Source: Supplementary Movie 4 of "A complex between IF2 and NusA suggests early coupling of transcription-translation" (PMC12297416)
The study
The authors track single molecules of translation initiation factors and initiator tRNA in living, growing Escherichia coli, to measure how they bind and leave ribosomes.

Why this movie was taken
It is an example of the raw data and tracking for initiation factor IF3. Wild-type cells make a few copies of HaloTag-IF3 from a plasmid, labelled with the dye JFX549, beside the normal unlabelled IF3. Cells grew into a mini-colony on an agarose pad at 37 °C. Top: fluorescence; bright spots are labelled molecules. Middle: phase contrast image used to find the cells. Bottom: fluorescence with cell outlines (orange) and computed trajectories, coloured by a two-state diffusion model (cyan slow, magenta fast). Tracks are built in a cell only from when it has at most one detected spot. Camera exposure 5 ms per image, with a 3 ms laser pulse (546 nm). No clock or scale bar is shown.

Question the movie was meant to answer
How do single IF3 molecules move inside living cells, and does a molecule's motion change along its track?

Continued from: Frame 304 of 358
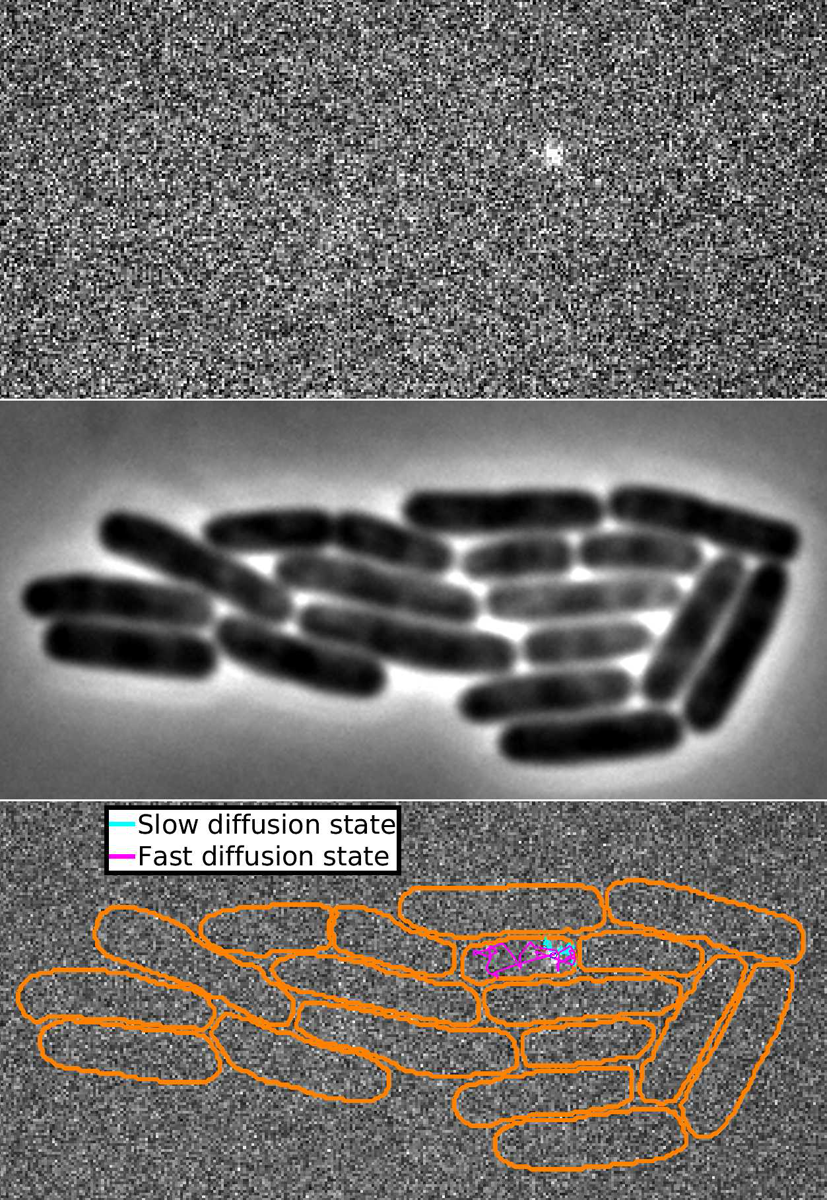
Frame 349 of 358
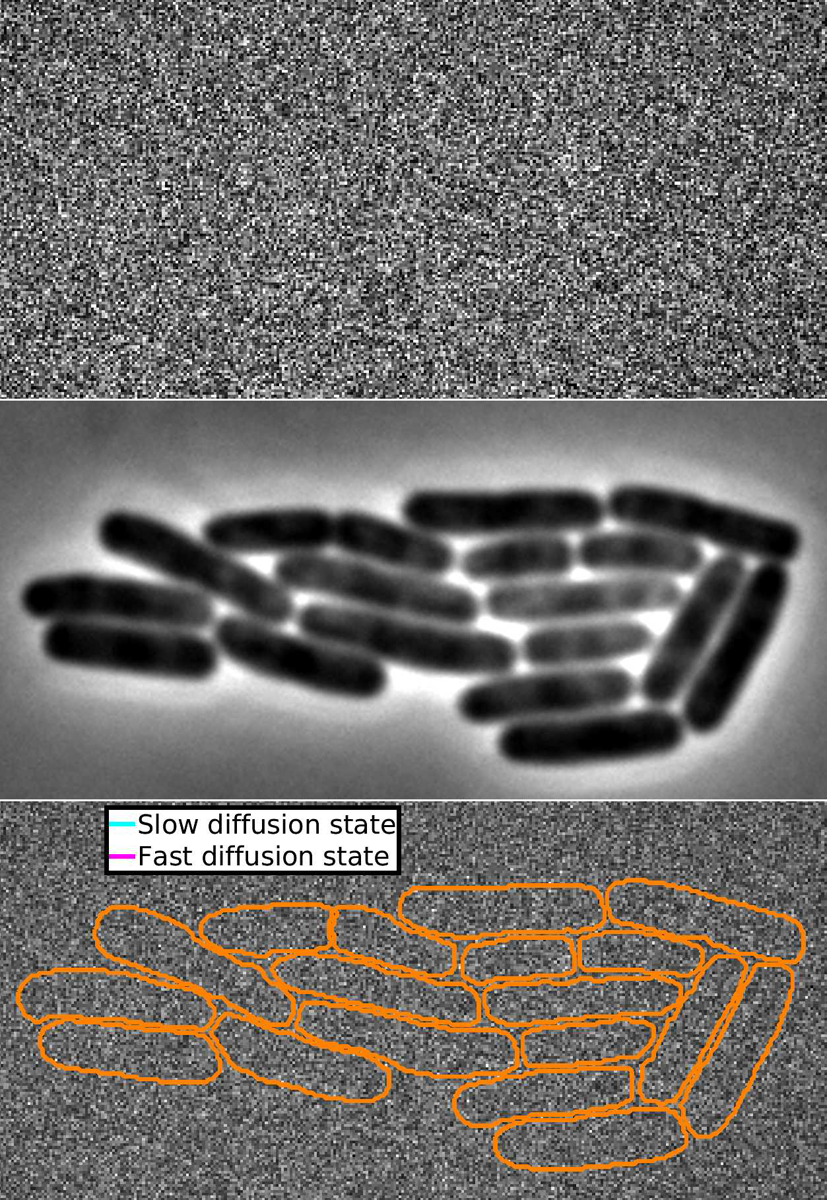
IF3 in the left short cell stays free, or only briefly bound, for as long as it is tracked. Over these roughly 225 ms it moves from near the pole facing its neighbour to mid-cell and back to that pole, and its fast track comes to fill most of the cell. No new slow segment appears, which supports the earlier reading that this IF3 left its large partner. With the previous interval, the fast state lasts about 450 ms. That is a lower limit on the time before rebinding, because loss of the signal ends the observation, and contacts of a few milliseconds could be missed. In other live-cell tracking, more than 90% of 30S subunits were engaged in translation (PMC8986856), so free 30S targets are probably few, and unlabelled IF3 competes for them.

The signal weakens for about 10 ms near the middle of its way back, is detected again at the pole for about 30 ms, and is all but lost in the last exposure, where its track ends. Defocus, a dark state or bleaching could each explain the loss. No cell now shows a clear labelled molecule, while unlabelled IF3 presumably keeps working unseen.

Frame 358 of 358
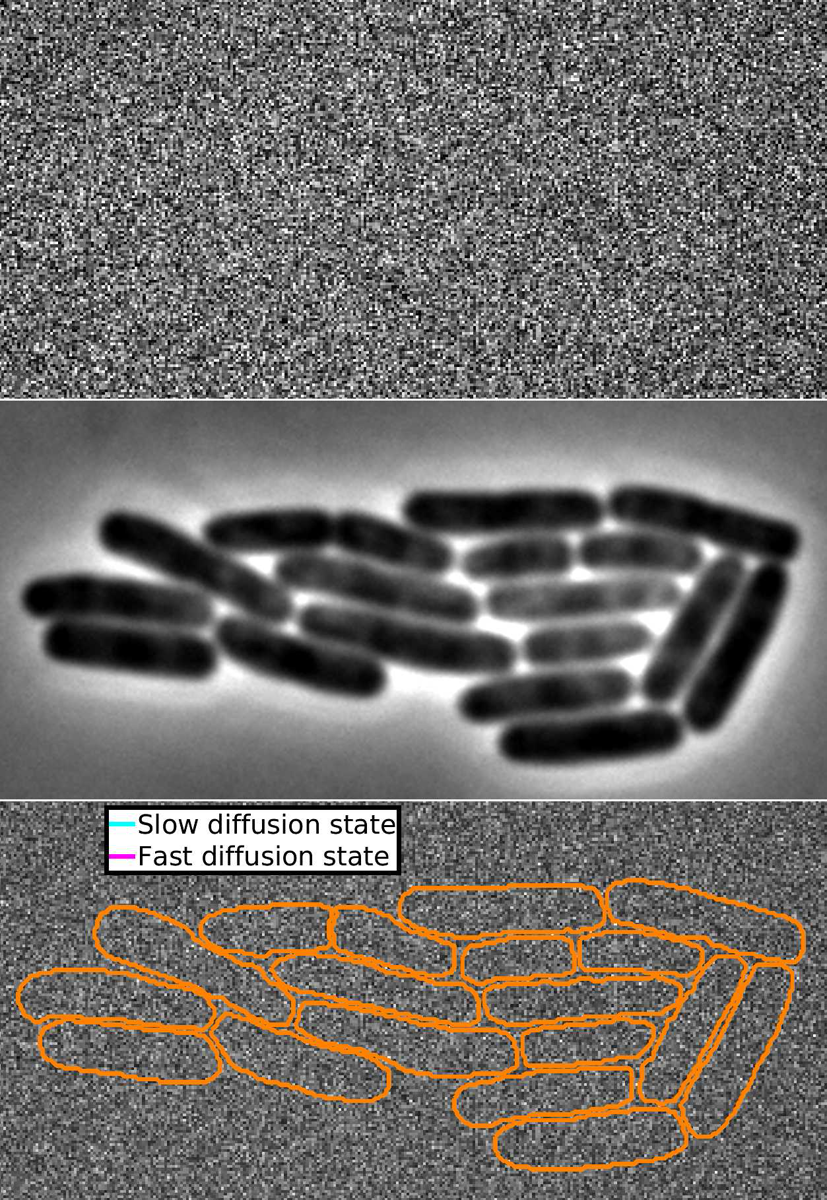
IF3 reappears in the left short cell, at the pole facing its neighbour and within about 10 ms of being lost there. The same molecule most simply came back from out of focus or a dark state, although a second labelled IF3 there, or one from the neighbour just across the junction, cannot be excluded.

It stays near that pole for about 30 ms, holding still for three or four exposures and then stepping about half a cell width across the pole, without a track. It is then lost, apart from one faint trace slightly further into the cell, and is gone by the end. A brief capture by a 30S subunit would fit the pause, but free IF3 can also linger at a closed pole, and this sighting is too short to decide.

The movie thus ends with no labelled IF3 in view. Its best evidence remains this cell's earlier track, where one molecule held slow for hundreds of milliseconds and then moved fast, as expected for IF3 leaving a ribosomal subunit.

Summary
IF3 cycles between the cytoplasm and the 30S ribosomal subunit, where it delays 50S joining and helps check the start codon. In these *E. coli* cells, sparse labelled IF3 moved in two broad ways. In the first 0.3 s, about a dozen molecules were visible at most and most tracked IF3 was fast, some of it crossing a cell width or more within tens of milliseconds. One molecule in a short cell switched from slow to fast at about 50 ms. Between about 0.3 and 0.5 s, IF3 in the rod below the short cells held still, gained a short fast segment and was lost. Labelled molecules meanwhile became fewer, probably through bleaching, although some reappeared.

From about 0.6 s the left short cell held the only lasting signal. Its IF3 stayed mainly slow until about 1.3 s, creeping to one pole, then roamed fast until about 1.74 s. It was seen again briefly at that pole before the end at 1.79 s. The cells did not visibly grow, as expected over so short a time.

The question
The movie answers partly. It clearly shows that single IF3 molecules either roam quickly or wander slowly within a small region, and that motion can change along one track; fast-state steps were about three times as long as slow-state ones. Frames 5–14 show an early slow-to-fast switch, and frames 259–304 the clearest, in which IF3 leaves a pole and reaches the other end of its cell. A switch in frames 79–124 is weaker, because that molecule moved only half a cell width before it was lost. The reverse change is also weaker: around frames 55–79, IF3 slows only across a broken track, and a return to slow within one track (frames 79–124) follows a very brief fast segment. Slow motion fits 30S binding and the switches fit release. In the paper's companion movie of labelled 30S subunits, sampled trajectories carried only the slow label and wandered over similar distances, which supports this reading. Motion still cannot identify the partner or show whether initiation finished. A few tracks, gaps and possible label errors cannot give reliable dwell times.

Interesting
1. IF3 apparently crossed three times between two end-to-end rods (frames 1–5 and 14–20), and probably once between the two short cells (frames 47–50), so these septa may still be open to proteins of this size. I am fairly confident about the first pair, since the rod left behind was empty each time. Photobleaching a freely diffusing fluorescent protein in one rod, with a membrane stain, would test it.

2. Slow IF3 drifted toward a pole and stayed there (frames 169–259). It may have been on a 30S with mRNA in a ribosome-rich region outside the nucleoid, such as the polar end-caps (PMC4488752). I have low confidence, because this is one molecule. Imaging many IF3 tracks with labelled ribosomes and DNA, with and without rifampicin to deplete mRNA, would test it.

3. Slow motion itself had two tempos in the left short cell: IF3 was almost fixed for over 100 ms (frames 99–122), then wandered up to two thirds of a cell width under the same slow label (frames 124–158). Two followed 30S subunits in the companion movie differed in the same way, so IF3 may have been on a 30S held by mRNA and later on a freer one. Other work does separate mRNA-bound from free 30S by speed (PMC8986856). I have low confidence, since defocus and few steps limit the comparison. Models with more states, and an IF3 mutant defective in 30S binding, could test this.

